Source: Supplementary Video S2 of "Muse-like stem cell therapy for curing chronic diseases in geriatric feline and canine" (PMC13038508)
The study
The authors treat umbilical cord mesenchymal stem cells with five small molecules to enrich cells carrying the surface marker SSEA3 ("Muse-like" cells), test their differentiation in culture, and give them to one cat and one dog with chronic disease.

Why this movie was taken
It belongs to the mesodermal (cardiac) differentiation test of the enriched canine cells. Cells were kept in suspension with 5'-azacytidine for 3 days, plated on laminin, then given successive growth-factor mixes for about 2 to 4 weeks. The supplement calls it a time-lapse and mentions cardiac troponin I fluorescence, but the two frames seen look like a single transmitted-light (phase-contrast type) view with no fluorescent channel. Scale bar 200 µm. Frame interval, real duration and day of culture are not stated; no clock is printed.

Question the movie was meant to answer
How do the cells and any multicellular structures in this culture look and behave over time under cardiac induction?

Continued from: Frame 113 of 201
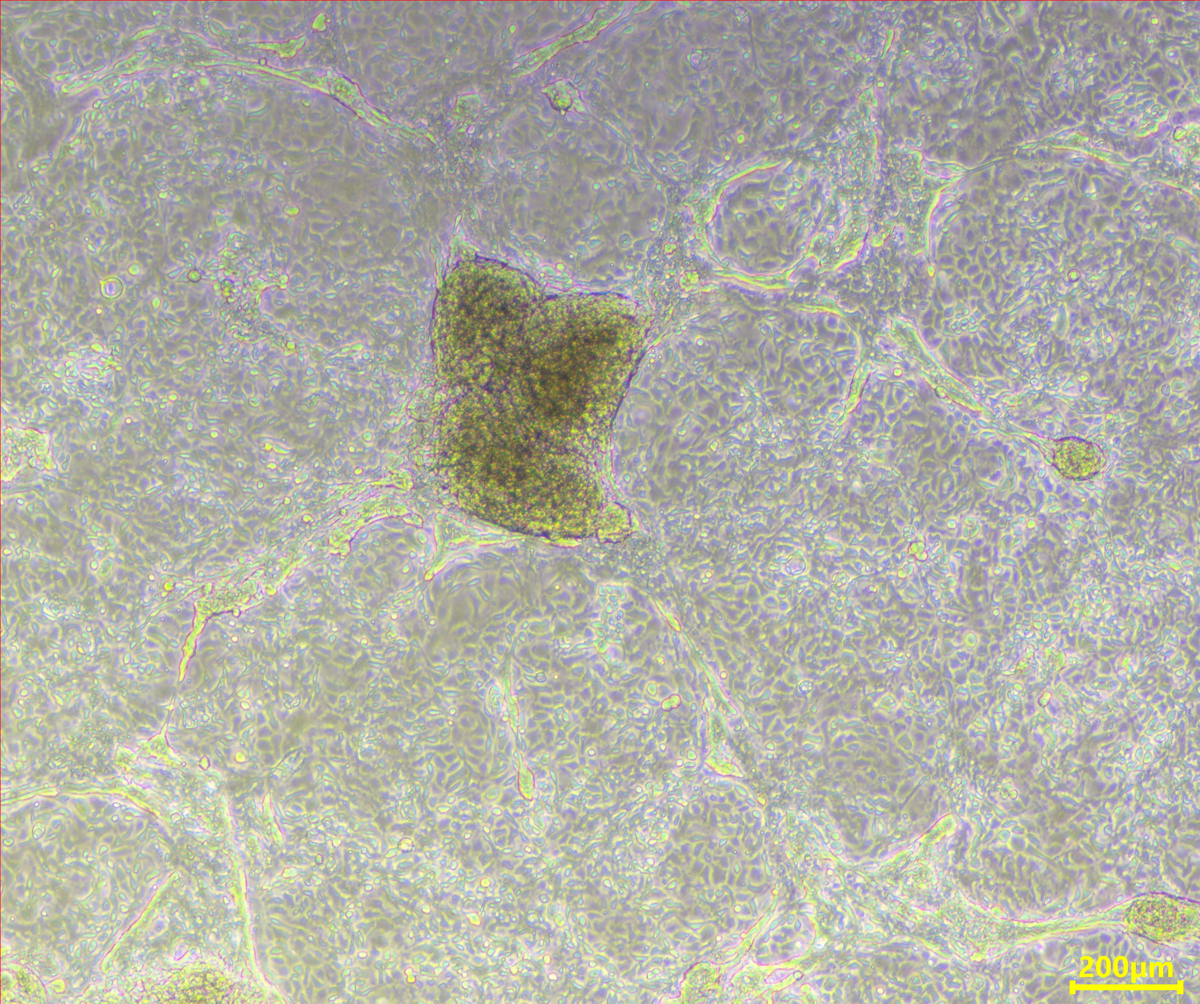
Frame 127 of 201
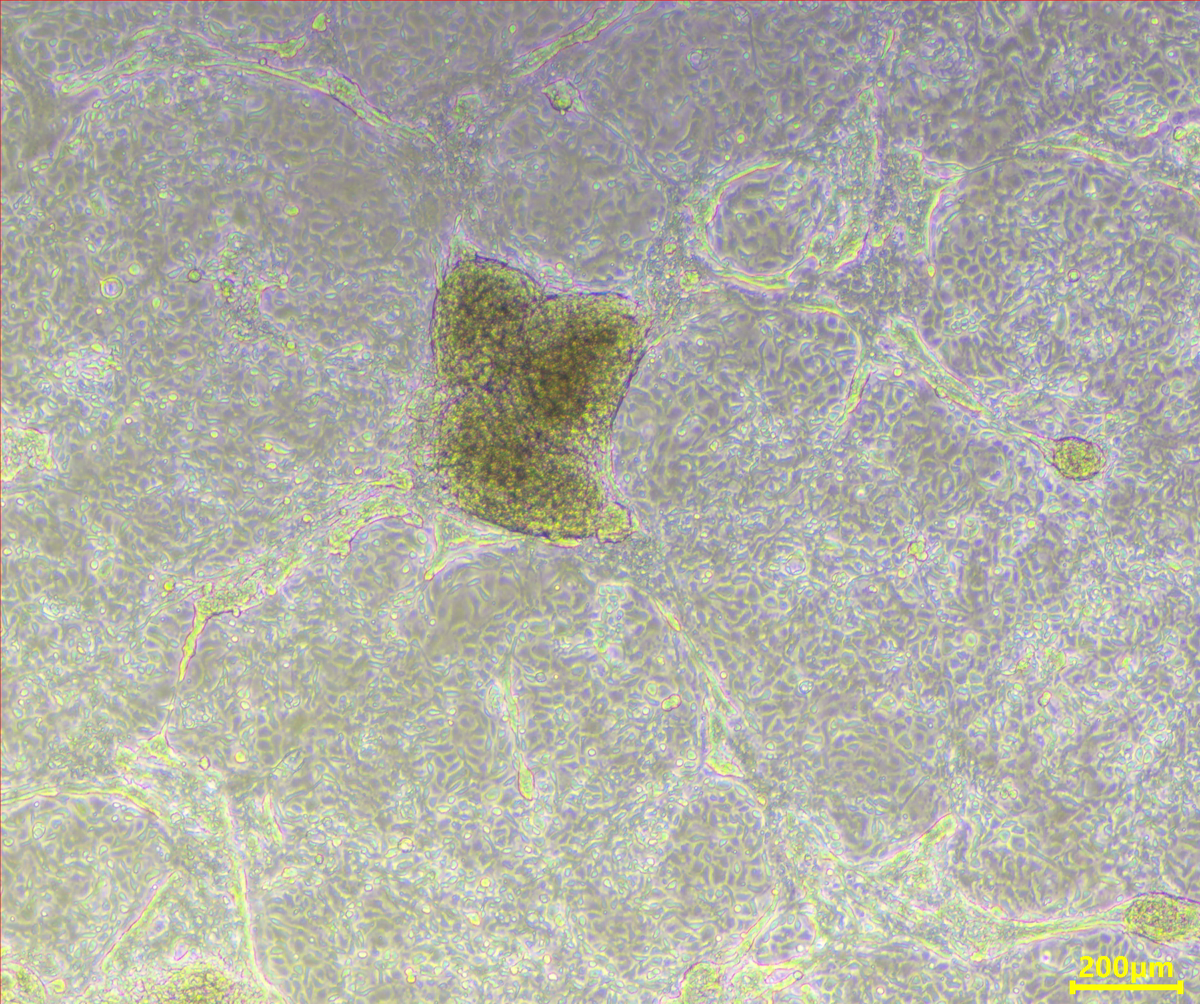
The large aggregate stays relaxed, with its lobes, notch and anchored corners unchanged. The twitch near frame 33 took several frames to contract and recover, and no frame here shows even partial shortening, so this stretch is a true resting phase as far as visible motion can tell.

The quiet now spans about 94 frames since that beat. If the muscle is cardiac, its cells are probably being held near a stable resting potential, with too little pacemaker drive to reach threshold; poor coupling between a few active cells and the rest would look the same. The ring and cords beside the aggregate also hold their shape and the sheet cells keep their neighbours, so no contraction is pulling on them and no remodelling is detectable. The spindle-shaped aggregate is resting again as well. Only that smaller cluster has beaten twice so far; repeated beating of the large mass remains unproven.

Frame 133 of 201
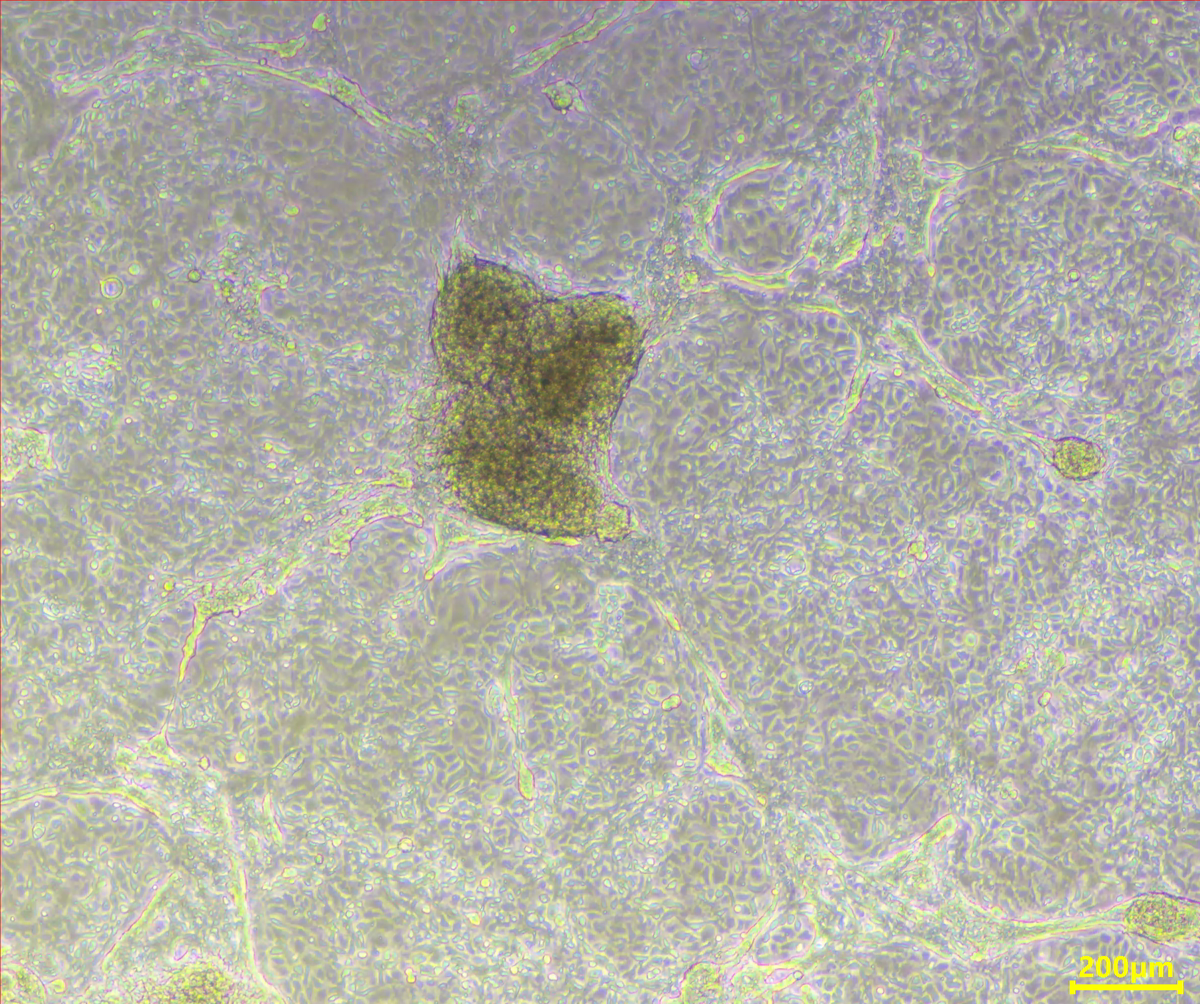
The large aggregate contracts a second time, and the same neighbour leads it again. The aggregate cut off by the field's edge starts to shorten at frame 128 and peaks at about frame 131. The large mass begins faintly at frame 131, is about a third shortened at 132 and nearly fully at 133, with most margins drawn in by 2-5 µm. Its lower and upper-left lobes lead the lobe facing the ring by a fraction of a frame, so excitation probably crosses the mass quickly. The corner cords are tugged inward, the small nodes beyond the upper edge twitch too, and the sheet stays put.

The leading aggregate precedes the large mass by about five frames in the first beat and about four in this one. That repeat favours coupling along the cords, with the cut-off aggregate as a possible pacemaker site, but two beats do not exclude coincidence. The spindle-shaped aggregate does not join in, so it follows its own rhythm and is not reliably coupled to the rest.

The large mass's onsets lie about 100 frames apart; one interval cannot establish regularity. Recurrent contraction after a long rest fits immature cardiac muscle with weak pacemaker drive, but skeletal-type muscle remains possible without troponin I staining or calcium imaging.

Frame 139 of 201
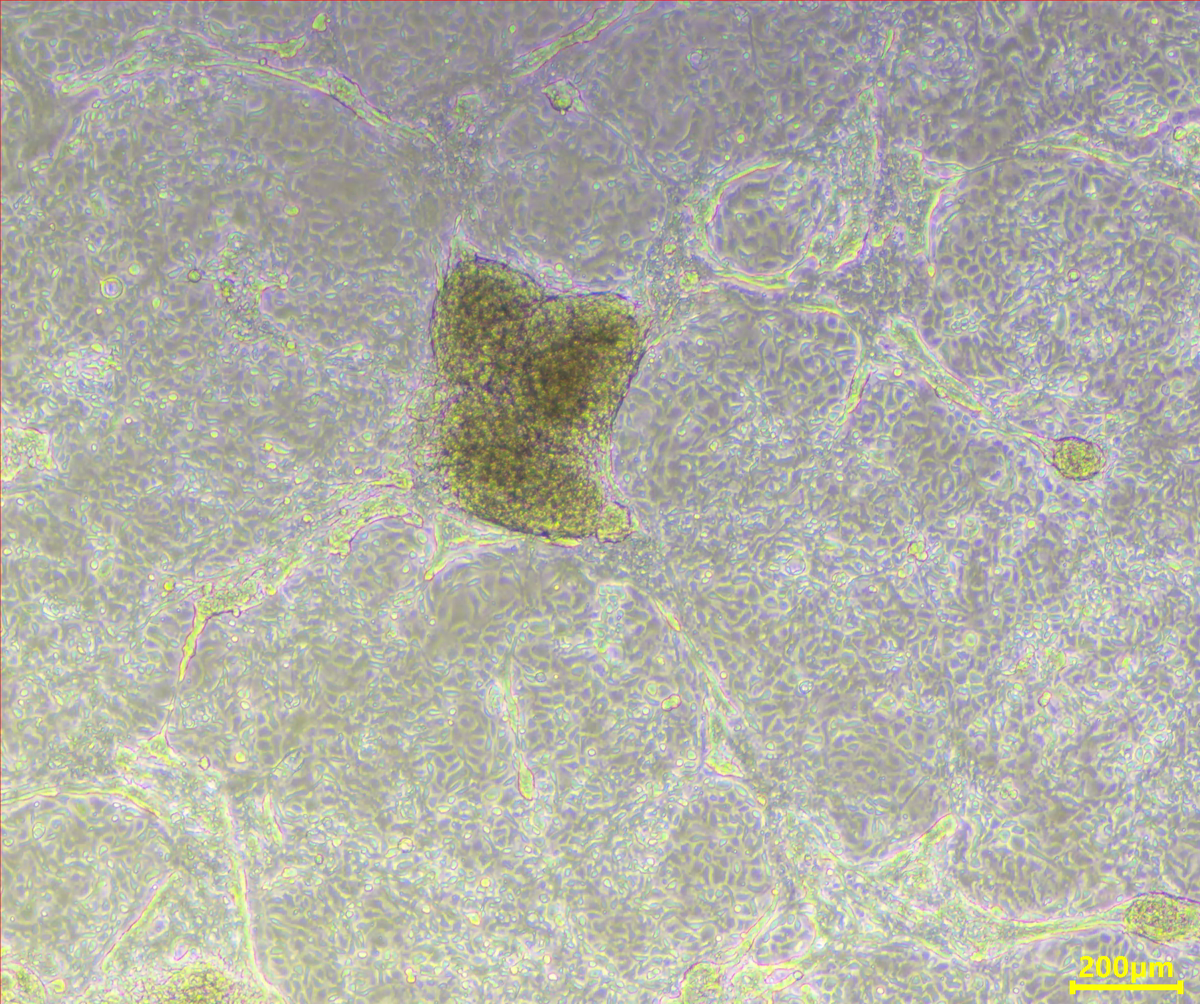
The large aggregate holds its second contraction and then begins to relax. Shortening is maximal at frames 134-136, still over 90% at 137, and then falls steeply, so about a third of it remains at frame 139. Its lobes and the notch between them move back outward together, and the cords at its corners slacken with it. The small nodes beyond its upper edge have already recovered most of their shape by frame 137, again ahead of the large mass, while the cut-off aggregate that led the beat is nearly relaxed.

The mass needed about two frames to shorten, and it is taking longer to relax. This is usual for heart muscle: in stem-cell-derived human cardiomyocytes, relaxation also lasts longer than contraction (PMC3984432), because calcium is released abruptly but removed more slowly. Those isolated cells held their contraction only briefly, whereas this mass stays short for three or four frames, perhaps because many cells or layers contract slightly out of step.

The course closely repeats the first beat, suggesting that the same contractile cells run the same cycle. The shape of the twitch alone cannot separate cardiac from skeletal-type muscle.

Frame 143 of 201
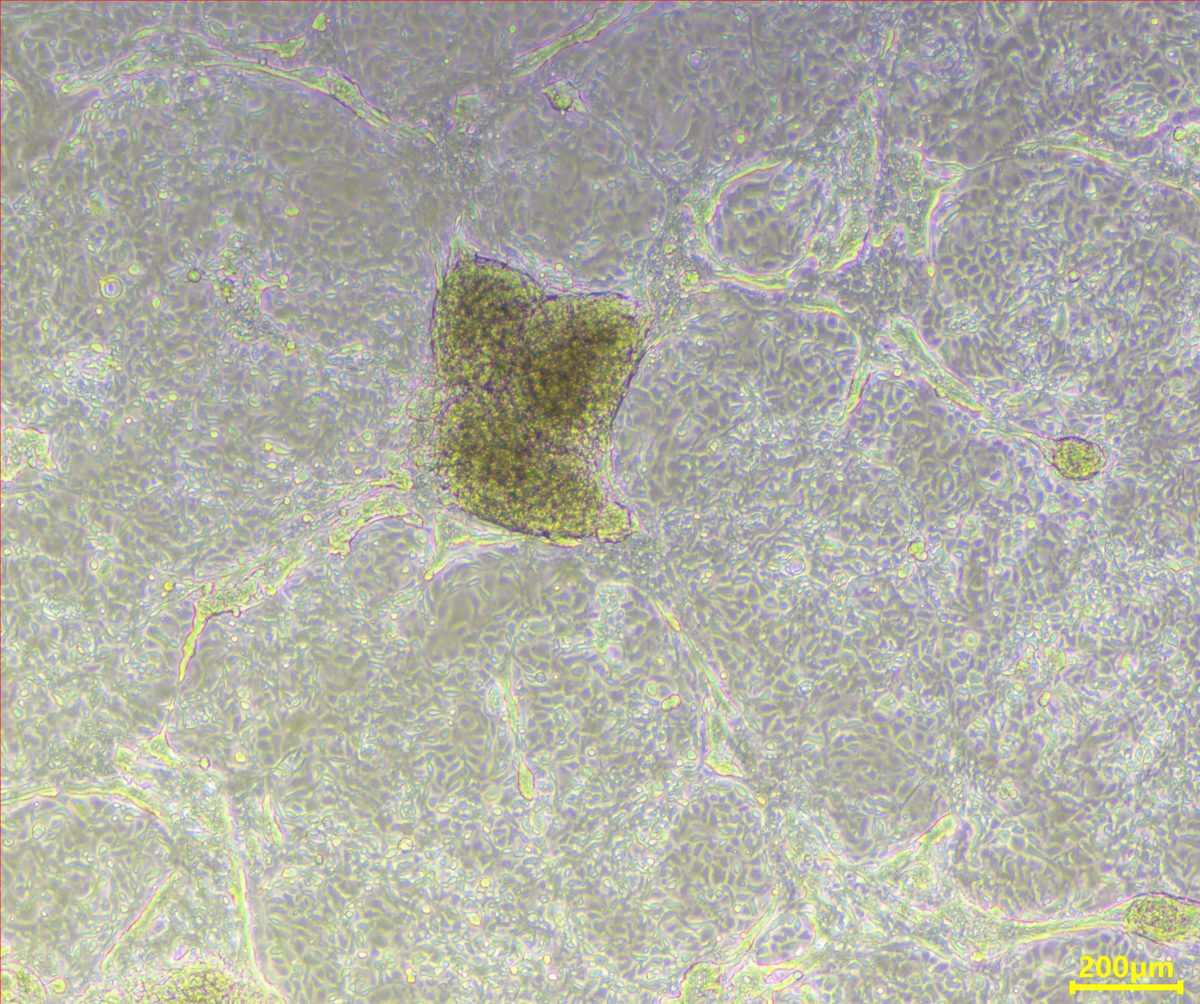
The large aggregate finishes most of its relaxation: about a fifth of the shortening remains at frame 140 and under a tenth at frame 143, where its lobes, notch and corners almost match the resting outline. Recovery slows as it nears rest. Such a tail fits the last calcium being cleared from the cells and stretched matrix and cords creeping back, though calcium is not visible and the two cannot be told apart.

No smaller contraction interrupts the recovery. In heart muscle overloaded with calcium, spontaneous release from the sarcoplasmic reticulum can trigger after-contractions soon after a beat; their absence gives no sign of that instability, although four frames are a short window.

The cords at the corners have returned to within a few tenths of a micrometre of their starting places, and the sheet cells keep their neighbours, so the beat is leaving no lasting deformation in its surroundings.

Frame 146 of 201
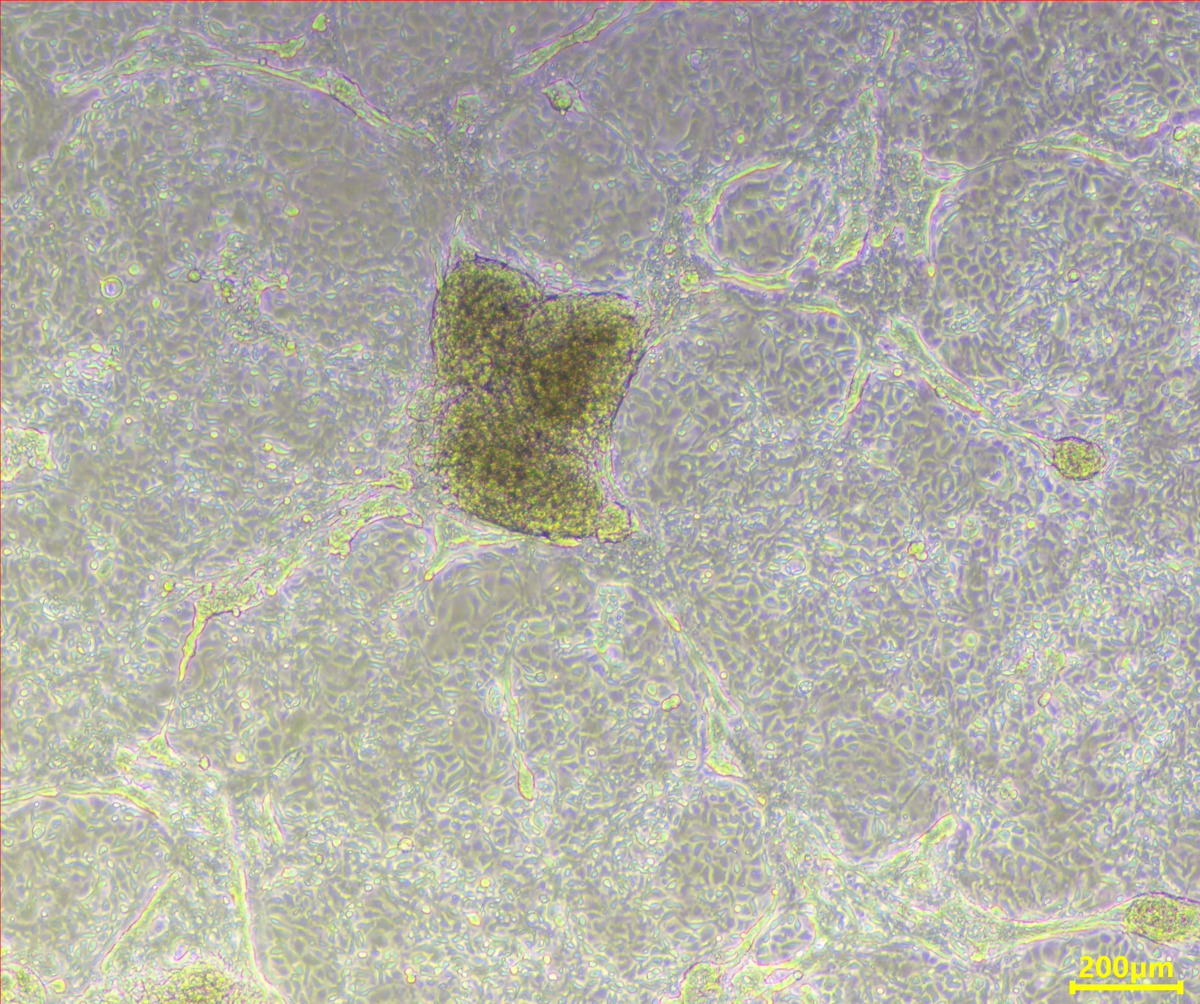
The large aggregate is in the last, slow tail of its relaxation: the remaining shortening, a few per cent, keeps shrinking, and no after-contraction interrupts it. The lobes, notch and corners look at rest to the eye. The smooth return makes an early after-contraction of similar size less likely, though smaller twitches could go unseen.

The ring, cords and small nodes are quiet again after taking part in the beat. The cords at the corners were mainly pulled by the mass, since they moved toward it and followed its time course. The nodes beyond its upper edge shortened together with the mass but recovered sooner, so they probably have working contractile cells that were excited in the same beat.

The small aggregate at the end of the cord beyond the ring did not move with the beat. It is probably either not electrically coupled to the beating cells or lacks enough organised sarcomeres to shorten; without calcium imaging, silent conduction through it cannot be excluded.

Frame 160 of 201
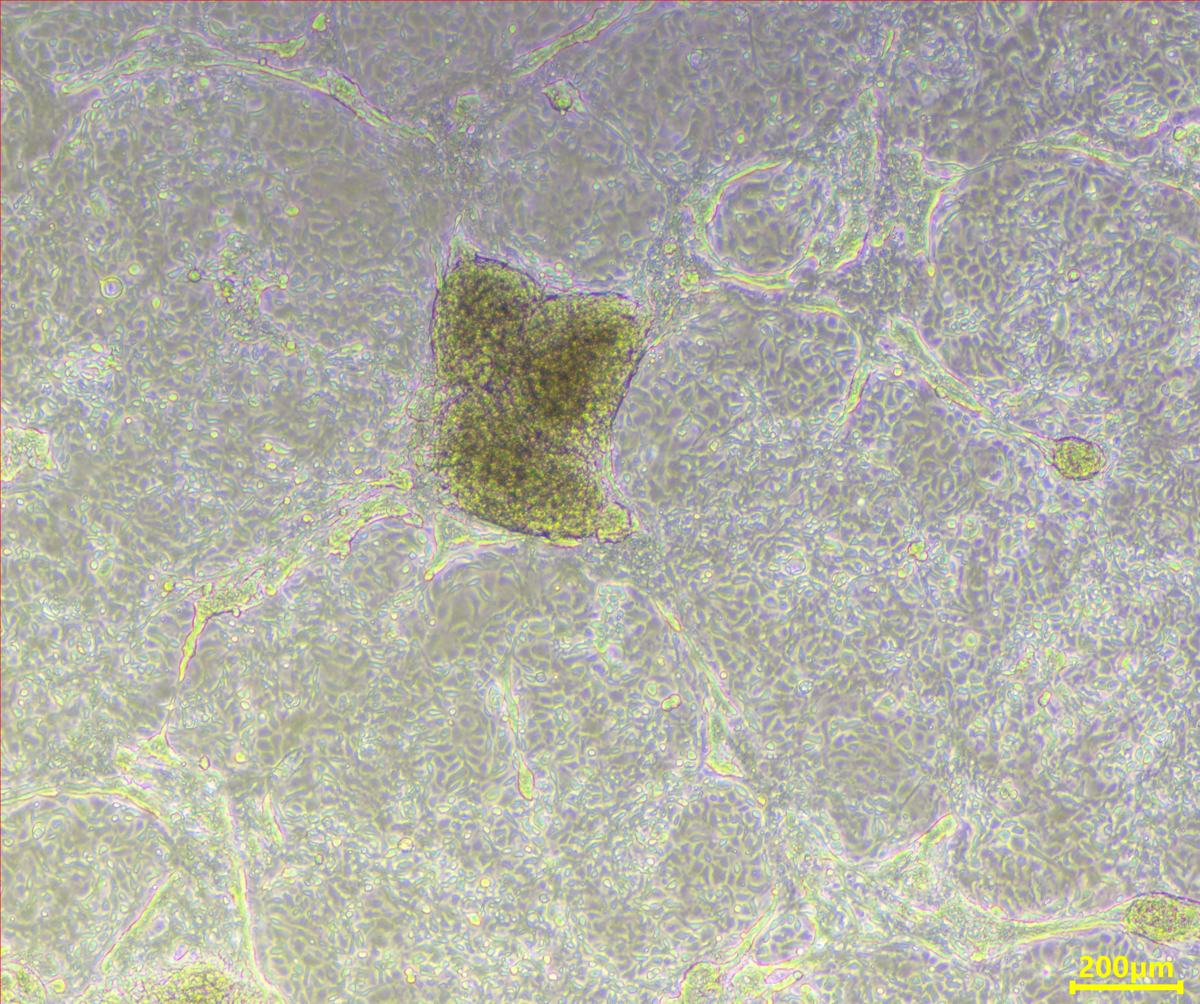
The large aggregate remains in its second resting phase: its lobes, notch and corners keep the same shape at every moment sampled, two or three frames apart. About 27 frames have passed since the second beat began, so the beat has not started a run of closely spaced beats, although a very small or brief twitch could have gone unseen.

This quiet is compatible with the slow firing suggested by the roughly 100-frame gap between beats, but it is still too short to test whether that gap repeats. If the cells are cardiac, their sodium and calcium channels have probably long recovered from inactivation, given how briefly each beat lasts. Weak pacemaker drive would then limit the next beat more than refractoriness does, though membrane voltage is not visible here.

The ring, cords and sheet cells also stay in place, with no independent contraction outside the aggregate.

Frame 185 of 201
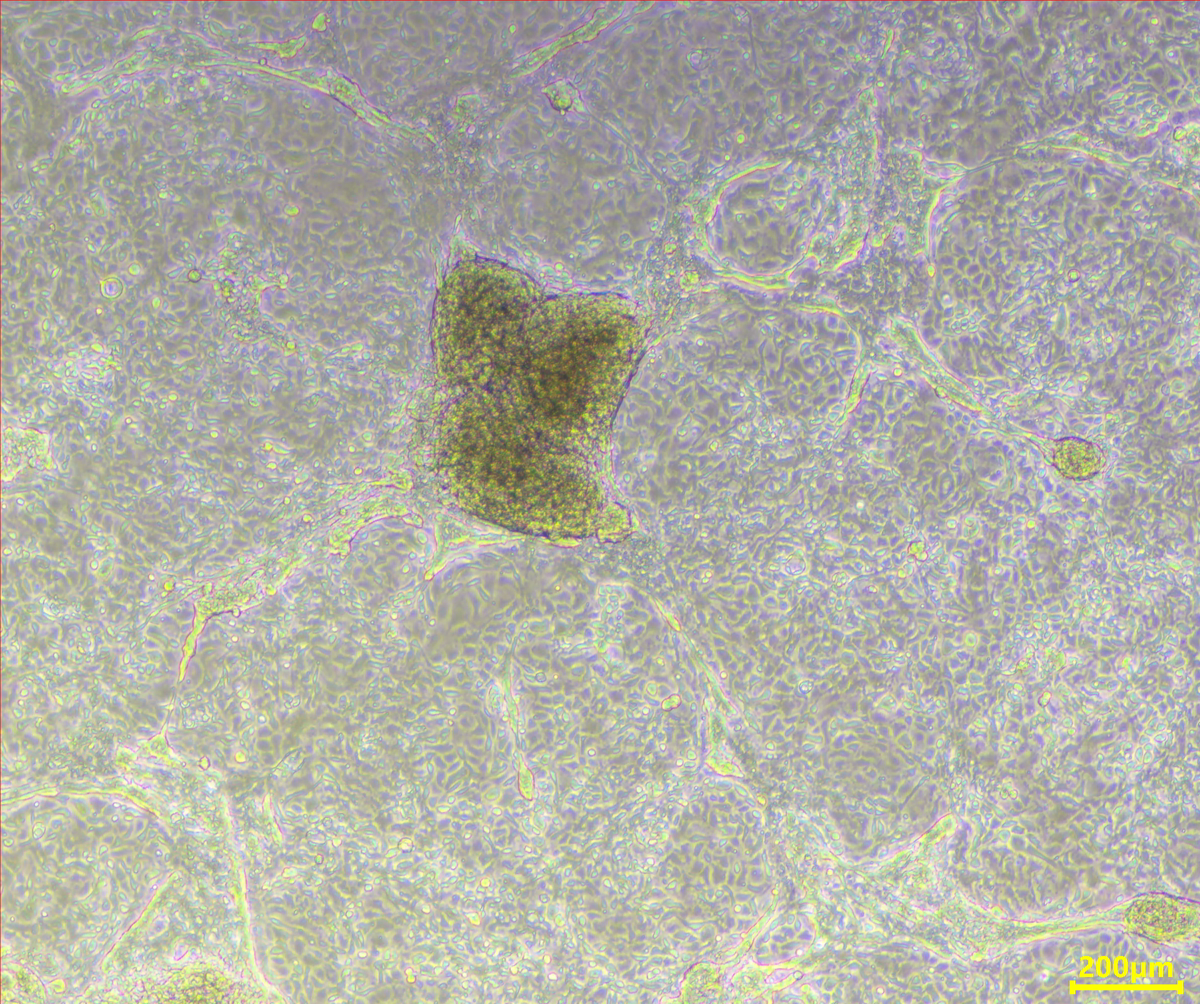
The spindle-shaped aggregate beside the scale bar contracts a third time, starting at frame 165, peaking at 167-168 and mostly relaxed by 171, while the large aggregate and the cut-off aggregate stay at rest. A cell cluster along its cord again moves with it. Its three onsets lie about 74 and then 64 frames apart, against roughly 100 for the large mass, so the culture holds at least two independent rhythms. The spindle's rhythm is faster but not steady. The cord toward the large mass does not twitch this time, so any conduction along it is unreliable.

Independent rhythms argue against one outside trigger, such as a jolt or medium flow, driving all contractions. If the cells are cardiac, each cluster probably has its own weak pacemaker cells, with poor coupling between distant clusters.

The twitch speed gives a rough guess at the time scale. Stem-cell-derived human cardiomyocytes relax over about 0.2-0.6 s (PMC3984432); if the large mass's roughly five frames of relaxation match that, it beats about every 4-12 s. That is slow, and within so short a movie crawling cells would hardly move, as the unchanged sheet suggests.

